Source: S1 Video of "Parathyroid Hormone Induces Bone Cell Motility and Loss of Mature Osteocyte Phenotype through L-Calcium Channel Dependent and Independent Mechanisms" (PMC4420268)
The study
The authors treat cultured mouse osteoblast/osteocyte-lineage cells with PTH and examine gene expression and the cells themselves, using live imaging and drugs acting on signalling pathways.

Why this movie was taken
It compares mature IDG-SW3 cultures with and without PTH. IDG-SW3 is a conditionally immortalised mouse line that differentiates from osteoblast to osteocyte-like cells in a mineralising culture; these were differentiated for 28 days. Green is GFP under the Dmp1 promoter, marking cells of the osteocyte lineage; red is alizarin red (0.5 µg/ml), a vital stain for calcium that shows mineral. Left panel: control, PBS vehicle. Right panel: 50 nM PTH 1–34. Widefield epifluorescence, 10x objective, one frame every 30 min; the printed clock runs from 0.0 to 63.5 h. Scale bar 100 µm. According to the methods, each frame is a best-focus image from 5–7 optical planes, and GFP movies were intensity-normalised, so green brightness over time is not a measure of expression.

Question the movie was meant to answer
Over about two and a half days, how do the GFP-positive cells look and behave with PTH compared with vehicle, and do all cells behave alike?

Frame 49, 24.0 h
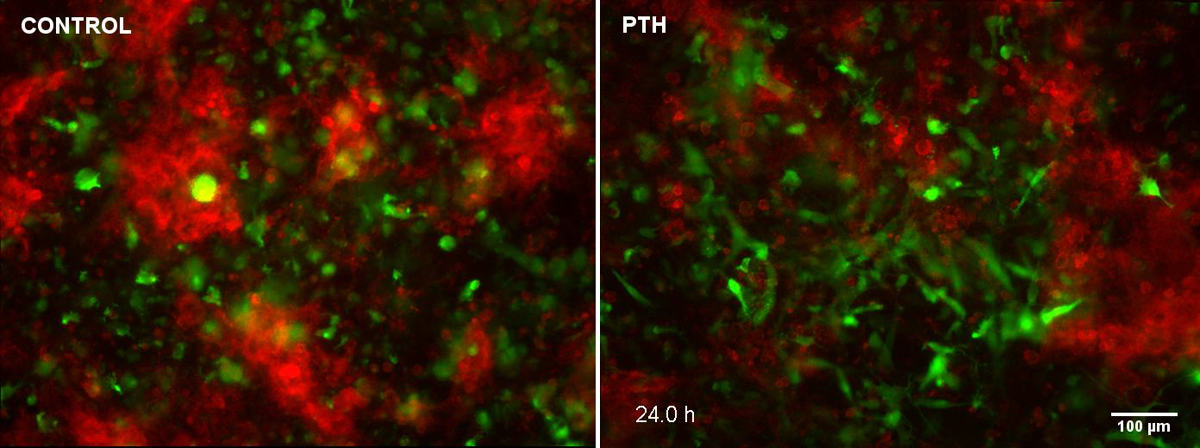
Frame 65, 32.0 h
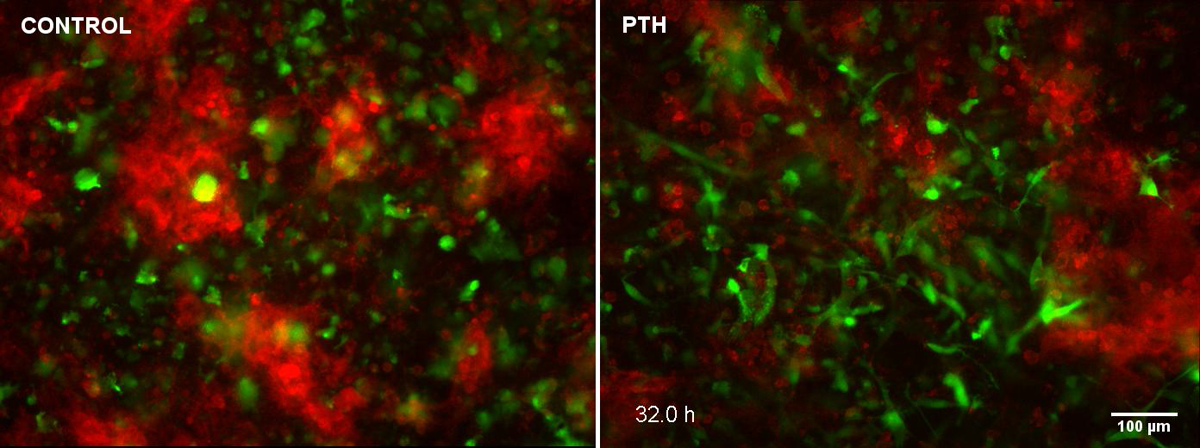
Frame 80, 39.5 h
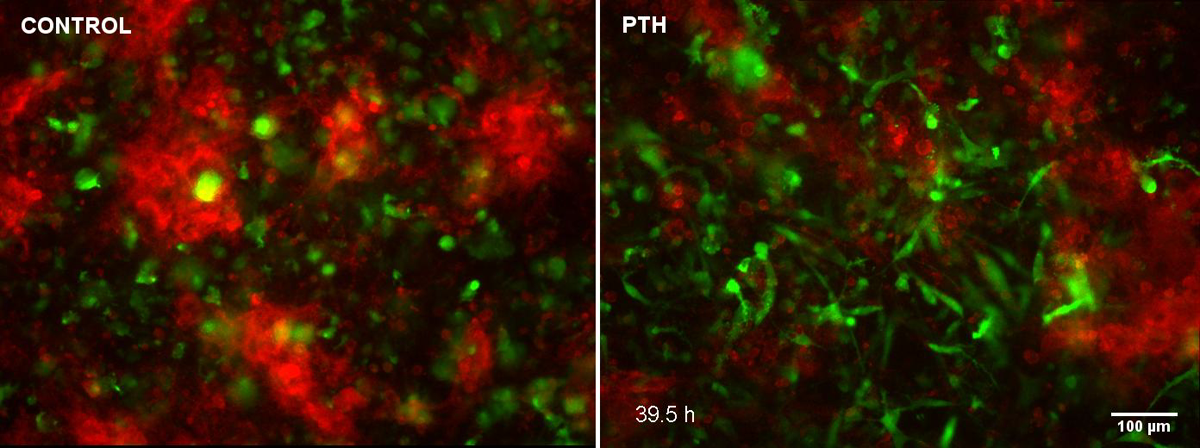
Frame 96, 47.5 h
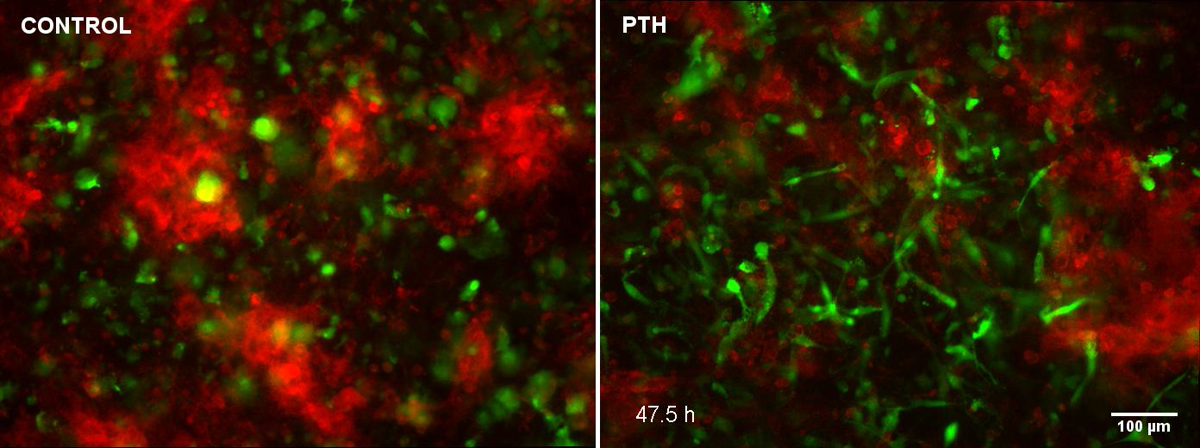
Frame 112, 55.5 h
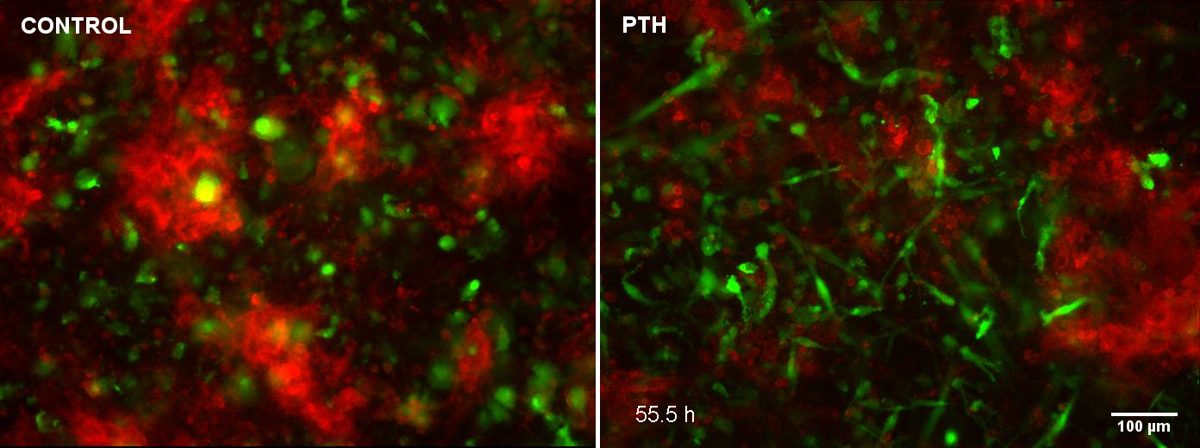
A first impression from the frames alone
Two round bodies lie side by side at 43.5 h, a possible division of a Dmp1-GFP cell. Seen: GFP over the mineral edge is broad at 39.5-41.5 h. At 43.5 h it shows as two similar, touching round bodies. By 45 h only a mottled body remains there, and a spindle then emerges beyond the anchored one. Knowledge: IDG-SW3 cells differentiated without interferon-gamma at 37 °C should lose T antigen and largely stop dividing. Inference: the pair could be late mitosis, which the earlier notes did not consider here. Alternatives are two overlapping cells that rounded together (a second cell was already suspected here), a lobed contracting cell, or a binucleate cell. A division would suggest PTH-associated reversal of maturity, so it merits a check despite the ambiguity.

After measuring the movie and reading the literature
Flagged pair is probably not a dividing cell
Two round bodies flagged as a possible dividing bone cell come together, part and fade rather than splitting for good, whereas one other green cell about 90 micrometres away does look like a division, and one cell in the untreated culture may be another.

The first reader asked whether a green bone cell divided over the mineral edge in the PTH culture. First the limits: this file has no nuclear marker, no raw focal planes and saturated green in the bodies, so division can only be judged by shape and motion.

The paired bodies are real, but the 30 min series fits division poorly. The pair appears at 42.0 h, earlier than noted, when an arch of GFP contracts. Its left part was a separate focus from 40.0 h; its right part was the arm reaching to the anchored spindle. Over 2.5 h the lobes sit 11 px apart, 15, as one peak, 11, one peak, 9, then fade; they never pass about 23 µm, and no two daughters are seen to spread. The same mass appears to have rounded at 36 h and spread again. The spindle that later leaves comes from another piece, about 45 px below. One lobed cell or two overlapping cells explains this best, about 80%. Death and mitosis remain at about 10% each: signal falls over 1.5 h while field sharpness is flat, and the onset is abrupt.

A better candidate lies 60 px (about 90 µm) to the left. A spindle at 40.0 h is one bright ball at 40.5 h and two bodies at 41.0 h, which part near the mother's axis to 27, 58 and 77 µm by 42.0 h. Later the lower body overlaps a neighbour. This is 1 clear split among 80 PTH transients viewed, of 133 found.

In vehicle, 1 probable split among 19 transients: a round body shows two peaks from 18.0 h, 27 µm apart by 23.0 h. Against it, the body was already round for 2 h and the pair re-merged for one frame, so it is weaker, and it warns that re-merging alone does not exclude division in the flagged pair. If real, division does not require PTH. One field per arm and a detector that missed the clear case forbid any rate comparison. S2 has one clear-looking case in PTH-treated primary cells.

The source text read and Figs 1, 3 and 6 report no division. IDG-SW3 are described elsewhere as differentiating without proliferation, while bulk DNA plateaus from day 21 to 28, which allows occasional divisions. Seen: contraction and fading of the flagged pair, lasting separation of one other. Inferred: mitosis of that one. Untested: any PTH effect or reversal of maturity.

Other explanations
(1) Late mitosis of one cell, about 10%. For: sudden bright doublet; mitoses probably occur nearby. Against: two parts beforehand, fluctuating gap, no lasting separation, no daughters spreading.
(2) Cell death, about 10%. For: bright condensation with a speckled rim, then loss of local signal over 1.5 h with neighbouring sharpness flat. Against: a faint patch lingers for hours. No death marker, so not excluded.
(3) One body split optically by mineral: a red ring is fixed near (1060,260), but the cleft shifts and tilts between frames and green texture does not follow red (r 0.04-0.20 in f85-91). It may sharpen the cleft.
(4) Binucleate cell: untestable with saturated cytoplasmic GFP.
(5) Best-focus plane switching: field sharpness flat, but a local change cannot be excluded and may explain part of the fading.

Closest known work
Nearest opened: PMC11371265 (passages): IDG-SW3 at 37 °C, total DNA rises to day 21 and plateaus to day 28; same line and stage, bulk DNA, no PTH, no live single cells. PMC7488085 (passages): states, citing Woo 2011, that IDG-SW3 differentiate without proliferation. PMC3765403 (passages): Dmp1-lineage cells leave bone chips and lose Dmp1-GFP; proliferative capacity suggested but not directly tested. PMC4420268 (opened, source): same movie, motility and marker loss. PMC6761144: opening only. Woo 2011 did not come up and was not read. What is left as new: one clear live split of a GFP-positive cell in a day-28 culture, and one probable in vehicle, neither mentioned by the source; ordinary for a conditionally immortalised line.

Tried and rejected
Automatic round-then-split detector: 0 vehicle and 4 PTH hits in S1, but it missed the clear split at (997,281), so its zero and its counts were discarded. Transient-rounding montage: 19 vehicle and 133 PTH transients at one threshold, 80 PTH viewed; the excess mainly reflects moving cells by eye, so no rate. Against my reading: a rounded phase of one frame is not universal (the vehicle cell was already round for 2 h), and the vehicle pair re-merged in f42 with a final gap of 27 µm. Vehicle flashes (303,167) f28 and (541,393) f59 return to nearly the same outline: focus flips or divisions in place, not counted. PTH (1010,114) f42 probable, (779,150) f42 possible. My earlier 107 µm gap for the PTH split was dropped because the lower body may be a neighbour from f86. Mineral texture and red-ring tests were inconclusive. S2 small bright persistent pairs were not counted. Not run: GFP shared between daughters, raw planes, nuclear marker.

